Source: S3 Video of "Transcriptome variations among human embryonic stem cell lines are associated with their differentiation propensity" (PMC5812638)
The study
The authors compare the transcriptomes of four human embryonic stem cell lines (H7, HUES1, HUES8, HUES9) by RNA-seq, and also put the lines through neural and cardiac differentiation protocols.

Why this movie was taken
It is one of four example movies, one per line, of cultures after cardiac differentiation; this one is HUES8. Cells were plated as a layer on Matrigel, treated with CHIR99021 (6 µM, 48 h) and then IWP2 (5 µM, 2 days) in RPMI/B27 without insulin, and moved to RPMI/B27 at day 7; cells were collected for analysis at day 15. The exact day of filming is not stated. Single panel, apparently transmitted light, with no fluorescent marker, labels or clock. Frame interval and scale are not given; about half of the 912 frames are repeats.

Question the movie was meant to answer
Do the HUES8-derived cells show any movement after this protocol, and if so, where in the field, with what timing, and how coordinated is it?

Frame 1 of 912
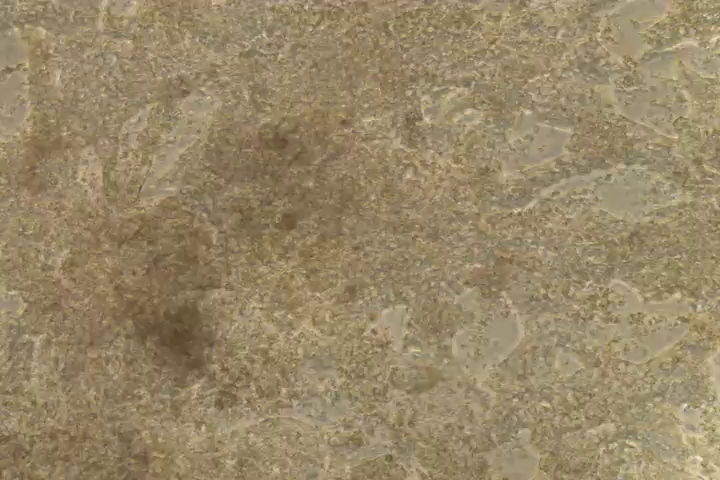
These HUES8 cells have been steered toward heart muscle by switching Wnt signalling on and then off. CHIR99021 inhibits GSK3 and stabilises β-catenin, which pushes pluripotent cells toward mesoderm; IWP2 then blocks Porcupine, so the cells cannot secrete active Wnt, which favours cardiac fate. In other cultures made this way, the young cardiomyocytes fire spontaneously: each action potential lets in calcium, the sarcomeres shorten, and gap junctions pass the excitation on to neighbours. Coupled cells therefore twitch together, while poorly connected patches keep their own rhythm. The movie asks whether these cells contract at all, where, how regularly and how far in step.

At this moment the cells form a dense, nearly continuous sheet. It is thickest in the mounds that look dark in transmitted light, where cells have probably piled up in several layers. Elsewhere, especially away from the mounds, the sheet opens into cell-poor gaps with smooth, curved rims and drawn-out strands, suggesting that the tissue is under tension or has partly retracted, though patchy cell loss could also leave such gaps. A single still cannot show beating, and without a marker it cannot separate cardiomyocytes from stromal-like cells. If contraction occurs, the mounds, gap rims and strands should reveal it.

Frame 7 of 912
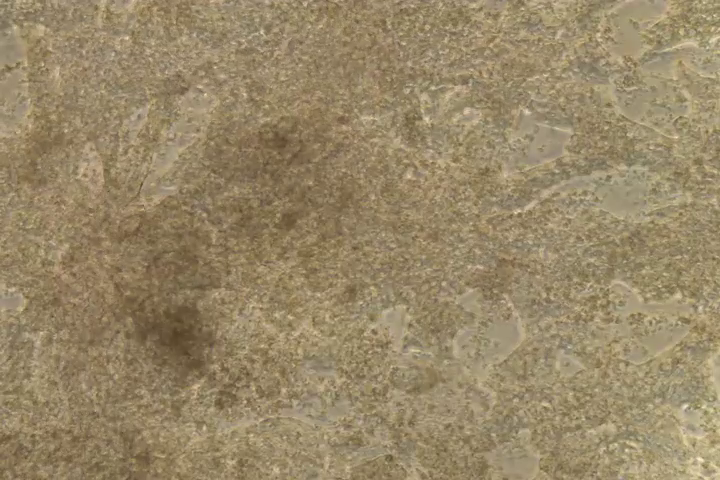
Part of the HUES8 sheet is already contracting. The strip between the cleft and the sheet's near edge slides lengthwise by about 5 pixels (roughly 0.7% of the field width). The tissue flanking the upper mound, on the side away from the lower mound, moves about 4 pixels in nearly the same direction. The small edge gap and the lower end of the cleft are carried along by about 2 pixels. The lower mound and the outermost gaps hardly move, so this is local deformation rather than drift of the culture. The fine grain is redrawn by video compression during the same frames, which blurs the exact onset but cannot displace some rims and spare others.

The sheet does not act as one unit. The tissue around the larger central gap has not joined the pull; it drifts 1 to 2 pixels away from the mounds, perhaps still recovering from an earlier one. In similar cultures a pacemaker-like region fires first and gap junctions carry the excitation outward, so the near side may be closer to the source. One pull cannot yet separate a heartbeat-like twitch from slow retraction; a quick return would.

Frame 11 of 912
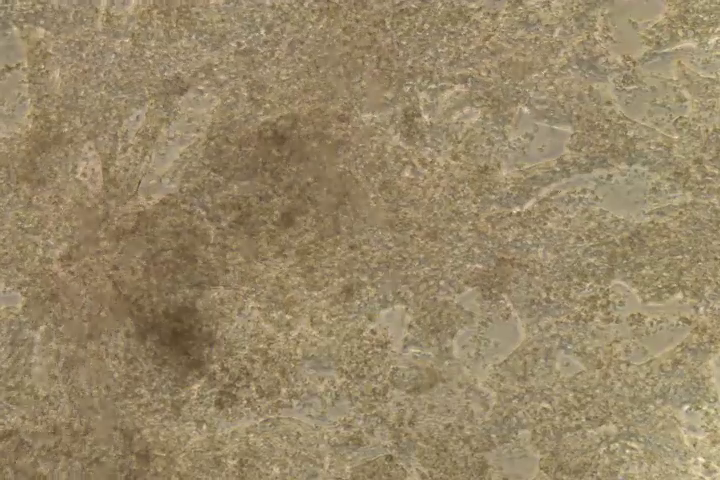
The contraction now probably spreads through the HUES8 sheet. The strip beyond the cleft is at its furthest point, about 6 pixels from where it began, and tissue nearer the middle has joined in: the upper mound and the lower end of the cleft have each shifted 3 to 4 pixels, and the open sheet between the mounds and the central gaps has started to move toward the near side. The small edge gap is carried further along the strip's direction of travel. The curved rim of the larger central gap has not yet been pulled, and the outermost gaps stay in place, so the stage is not moving. Fine detail blurs in patches around the mounds, probably because the compression cannot follow the moving tissue.

This sequence, near side first and middle later, fits excitation passing from cell to cell, with calcium release shortening the sarcomeres a little later in each region. Passive pull from the near side could contribute, but tissue that was merely dragged should move almost in step with it. The lower mound, although thick, still moves less than a pixel; it may contain few cardiomyocytes or be firmly held to the Matrigel.

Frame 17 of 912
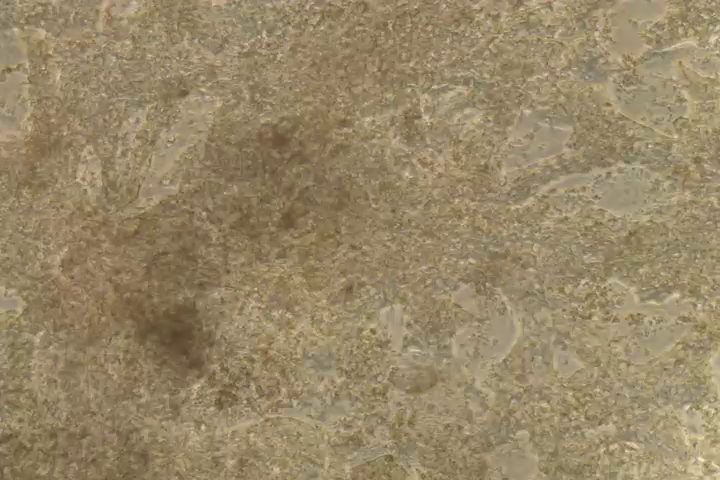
The contraction reaches the middle of the HUES8 sheet while its starting side is already relaxing. The tissue beside the larger central gap jerks about 6 pixels toward the mounds. The gap's curved rim follows by about 4 pixels and its smaller neighbour narrows. The tail of the spindle-shaped gap is drawn toward the mounds by a few pixels as well. Meanwhile the strip near the sheet's edge has recovered most of its displacement, and the lower end of the cleft has come most of the way back. The farthest corner gap moves only about half a pixel, so the culture as a whole is not drifting.

Opposite phases in two parts of one sheet are hard to explain by a single passive pull. They fit a travelling wave of contraction, in which central cardiomyocytes shorten for themselves roughly 7 to 9 frames after those on the near side, while calcium is already being cleared from the cells that fired first. The jerk coincides with a field-wide redraw by compression, so its abruptness is not a measure of shortening speed.

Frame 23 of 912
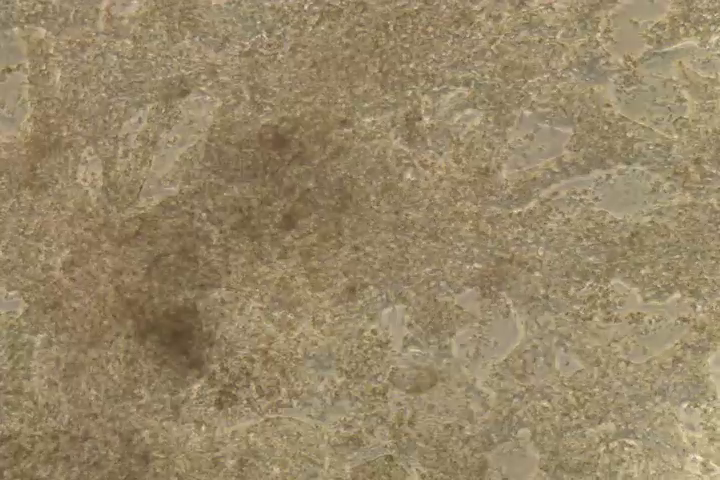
The HUES8 sheet relaxes, completing one beat. In the middle, the curved rim of the larger central gap moves back away from the mounds and its smaller neighbour widens again, mostly late in the interval; the tissue beside the rim recovers nearly all of its displacement. The cleft, the small edge gap and the strip between them lie within about half a pixel of where they began. The triangular gap farther away returns too, by a smaller distance because it was pulled less.

If these are cardiomyocytes, calcium is being cleared from their cytosol, so cross-bridges detach and the stretched cells and Matrigel attachments spring back. The whole sequence, near side pulling first, middle pulling later, then both returning, fits within about 22 frames. A return this complete argues against slow, non-cardiac retraction. One cycle cannot show a rhythm, and without a marker the movie cannot say which of the moving cells shorten and which are dragged.

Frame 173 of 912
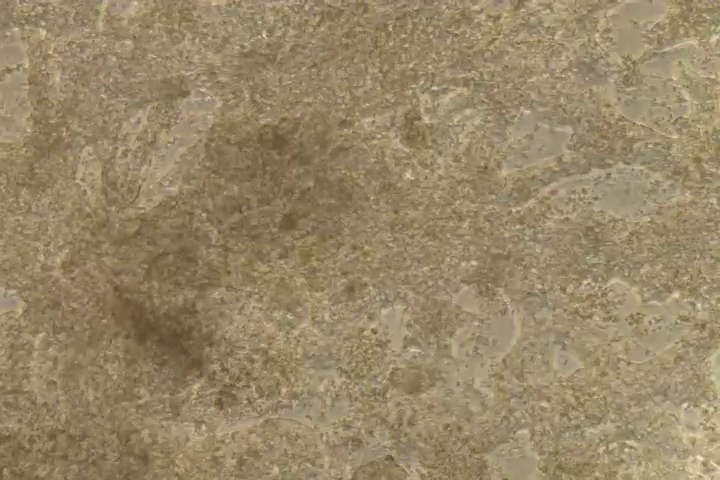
The HUES8 tissue contracts rhythmically, and the strong part of the sheet has kept a period of about 22 frames since the first beat. In this cycle the strip near the edge moves about 6 pixels and returns. The lower end of the cleft is carried about 3 pixels and comes back, and the spindle-shaped gap's tail follows a few frames later. The beat rate in real time cannot be given without the frame interval.

The far gaps and the resting positions of the rims are unchanged after about seven cycles, so elastic recoil of cells and Matrigel attachments restores the sheet each time. The largest movements lie in the near strip and, in strong beats, between the mounds and the larger central gap; the lower mound itself moves less than a pixel. Thickness is therefore no guide to contraction here. The dark haze beside that mound has lengthened toward the near edge, which is too slow to belong to a beat.

The central tissue does not answer every beat. Around frames 48 to 70 it barely moved while the near side contracted as usual, and in the present cycle its pull is weaker than before. The excitation probably sometimes fails to pass, although weak calcium release in those cells would look similar.

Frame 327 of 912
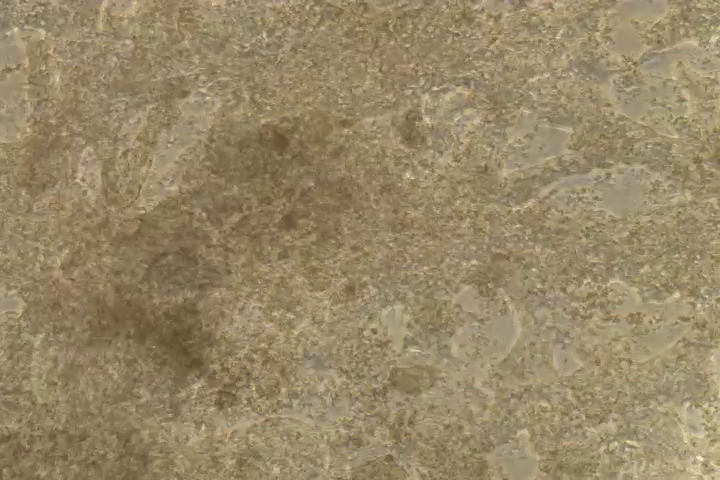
The HUES8 sheet beats strongly in this cycle, and after about seven more cycles it shows no steady retraction. The near strip moves about 6 pixels and returns, and the lower end of the cleft swings nearly 3 pixels even though its outline stays drawn out as a thin line. The open sheet between the mounds and the central gaps follows, then the tissue beside the larger central gap, which is pulled several pixels toward the mounds. The far corner gap moves less than a pixel.

The order is the same as in the first beat, so the impulse probably keeps entering from the same side. A steady direction fits one dominant pacemaker region that resets the rest of the coupled sheet before those cells reach threshold on their own.

The middle failed to follow normally once in this stretch: around frames 247 to 260 its tissue stayed near the pulled position and made only a small excursion. The near side kept its rhythm, so the fault lies in transmission to the middle or in the response of the cells there, not in the source.

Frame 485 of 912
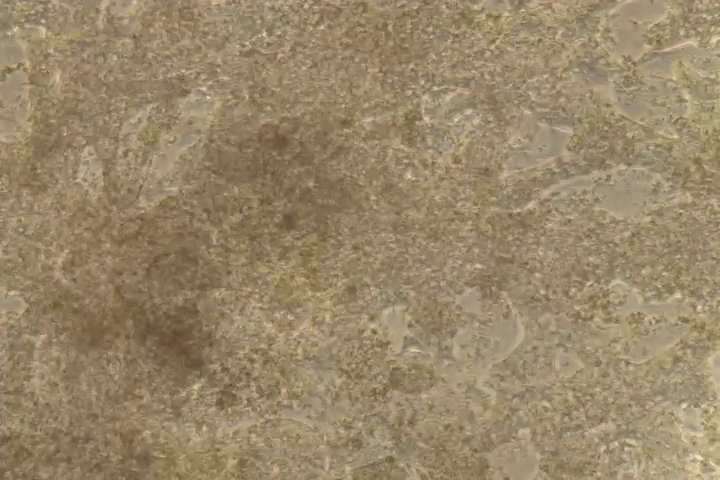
The HUES8 sheet contracts clearly again, with the near strip moving more than 5 pixels early in the cycle and the lower end of the cleft about 3. The tissue beside the larger central gap then makes one of its large excursions, 7 to 8 pixels toward the mounds; the gap's rim is pulled 4 to 5 pixels and the spindle-shaped gap's tail a similar distance. All are close to their starting places by the end. The triangular gap moves too, by nearly 3 pixels, so the beat extends well beyond the thick tissue; only the outermost corner is nearly still.

This strong central beat follows a lapse. Around frames 400 to 440 the central tissue missed two beats in a row while the near side went on contracting every 22 frames, and it then resumed in time with the near side. In other cardiac cultures, poorly coupled or non-muscle cells slow conduction (PMC5644204), and marginal coupling is a likely reason here. A central region still refractory when the next impulse arrives would also drop beats.

The sheet's rims rest where they did before, so repeated pulling has not torn its Matrigel attachments.

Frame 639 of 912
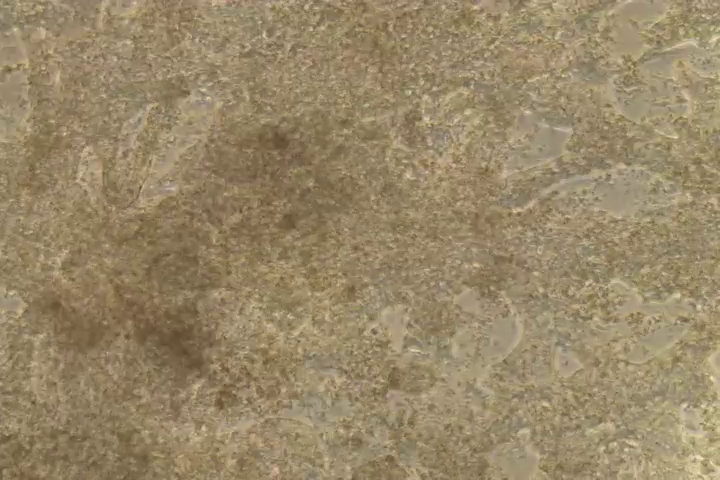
The middle of the HUES8 sheet resumes beating after another missed cycle. Around frames 600 to 620 the tissue beside the larger central gap hardly moved, although the near strip contracted on time; one earlier beat, near frame 533, was also weak there. In the present cycle the near strip moves about 6 pixels, the lower end of the cleft about 3, and the central tissue then follows with a pull of 5 to 6 pixels toward the mounds, with the spindle-shaped gap's tail moving slightly before it.

The near side has not missed a beat, so the pacemaker, wherever it lies, is steady and the failures arise farther along the path. The cells nearest the lower right-hand gaps, last in line, lose more beats than the middle does, as expected if an impulse weakens as it crosses sparse or poorly coupled tissue.

The strand at the lower end of the cleft changes between a thin line and a U-shaped fold partly because compression redraws it, so its displacement is a better guide to the beat than its outline. The far gaps and the resting positions of the rims remain as before.

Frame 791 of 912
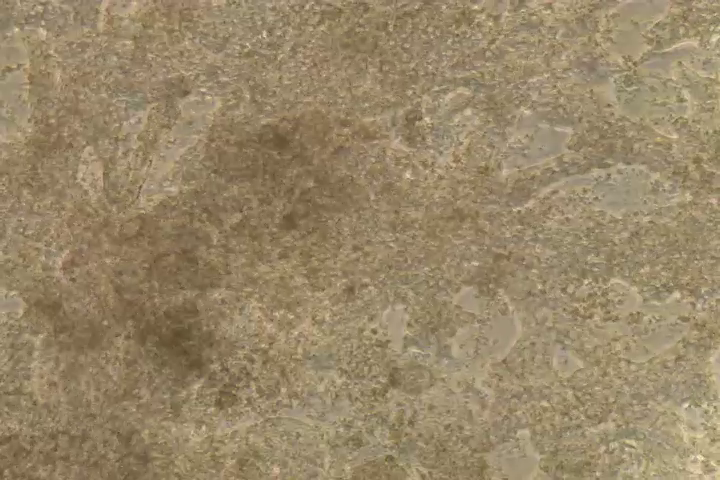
The HUES8 sheet contracts strongly in this cycle and remains firmly anchored. The near strip moves 5 to 6 pixels, the lower end of the cleft about 3, and the open sheet beyond the mounds 3 to 4. The tissue beside the larger central gap then swings about 8 pixels between its outermost and its most contracted position, and the spindle-shaped gap's tail is pulled about 5 pixels toward the mounds. All are back near their starting places by the end, so the gaps are neither closing nor widening.

The central tissue has followed every near-side beat in this stretch, although the gap rim farther along was weakly pulled on some of them. Transmission across the sheet is therefore better than in the earlier stretches with missed beats, without any change in the near side's 22-frame rhythm. This intermittency fits coupling that is only just sufficient rather than a permanent break between patches.

Tissue between the upper mound and the spindle-shaped gap has become darker than early in the movie. The darkening is slow and outlasts each beat, so it is not contraction; material shifting above the sheet, a change of focus or slow cell movement could each produce it.

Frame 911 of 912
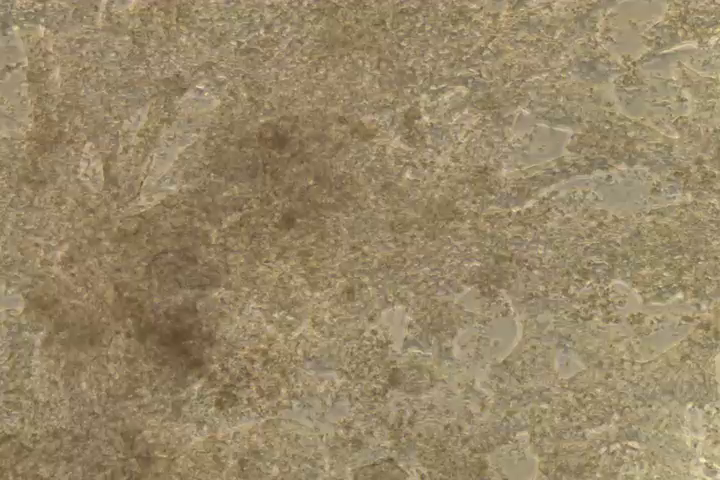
The HUES8 sheet ends the movie still beating, with a new contraction under way. Early in this stretch the middle completes its pull, the tissue beside the larger central gap moving about 7 pixels toward the mounds while the near strip is already recovering. In the last few frames the near strip contracts again by about 5 pixels, and the upper mound and the lower end of the cleft begin to follow, which is why the cleft looks drawn out. The middle has not yet fully relaxed when the next beat starts.

The tissue beside the lower right-hand gap moves about 5 pixels, later than the rest of the sheet. It has skipped more beats than the middle, including two since the last look, and the middle itself missed one near frame 865. These distant cells are thus mobile and probably coupled, but unreliably.

The near strip swings as far as it did at the start and its resting position has shifted by less than half a pixel, so there is no fatigue or progressive retraction over the movie. The tissue between the lower mound and the smaller central gap still moves less than a pixel; it may lack cardiomyocytes or be held too tightly to show shortening, which movement alone cannot tell apart.

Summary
The HUES8 cells contract spontaneously and repeatedly throughout the movie. The strip of sheet on the near side of the cleft beats every 22 frames (22.1 ± 0.7), about 41 times, without a missed beat, moving about 6 pixels (0.9% of the field width) each time and with no loss of amplitude. Each beat travels: the near strip and the tissue flanking the upper mound move first, the upper mound and cleft about 1 frame later, the triangular gap after about 4, the tissue beside the larger central gap after 7 to 9, and the lower right-hand tissue after about 12 where it responds. Moving tissue is mostly drawn back toward the side where the wave began, then recoils. Landmarks return to their resting places, and the nearly still regions exclude stage movement, so neither drift nor steady retraction explains it. Cardiomyocytes shortening after calcium release are the likely engine, but the movie does not report calcium, voltage or cell identity.

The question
Largely answered. Yes, the cells move, over most of the field and not only beside the mounds. The largest movements are in the near strip (about 6 pixels) and between the mounds and the larger central gap (up to 8 pixels); the lower mound, the tissue between it and the smaller central gap, and the far corner gap move about a pixel or less. Timing is regular at 22 frames per beat; beats per minute are unknown without the frame interval. Coordination is strong but sequential: patches share one rhythm with fixed delays, and the full delay exceeds half a cycle, so one side relaxes while the other contracts. It is also incomplete. The central tissue gave a weak or absent response in about 7 of 41 beats (near frames 48, 247, 400, 422, 533, 600 and 865), and the lower right-hand tissue moved in only about 28. Unlabelled tissue cannot show which moving cells are cardiomyocytes and which are dragged.

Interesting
First, the constant order of movement suggests one pacemaker region at or beyond the near side of the field. In other human cardiomyocyte sheets spontaneous excitation also spreads in one direction, but the order of contraction need not match the order of excitation (PMC7511828). I am confident of the mechanical wave, less so of the electrical path. Voltage or calcium imaging over a wider field would locate the source.

Second, beats drop out only downstream, while the source keeps time. Marginal gap-junction coupling, non-muscle cells in the path, or cells still refractory when the next impulse arrives could each cause this. I am confident of the missed movements, not of the cause. Slowing the source with ivabradine, or pacing it, would test refractoriness; connexin 43 and troponin T staining after filming would test coupling and composition.

Third, dark, poorly focused patches change slowly, independently of the rhythm: the haze beside the lower mound extends toward the near edge, and a spot beyond the upper mound darkens from about frame 450 to 640 and then stays. Overlying cells or debris may be shifting, or focus may change; my confidence is low. Focal stacks and labelled nuclei would separate these.

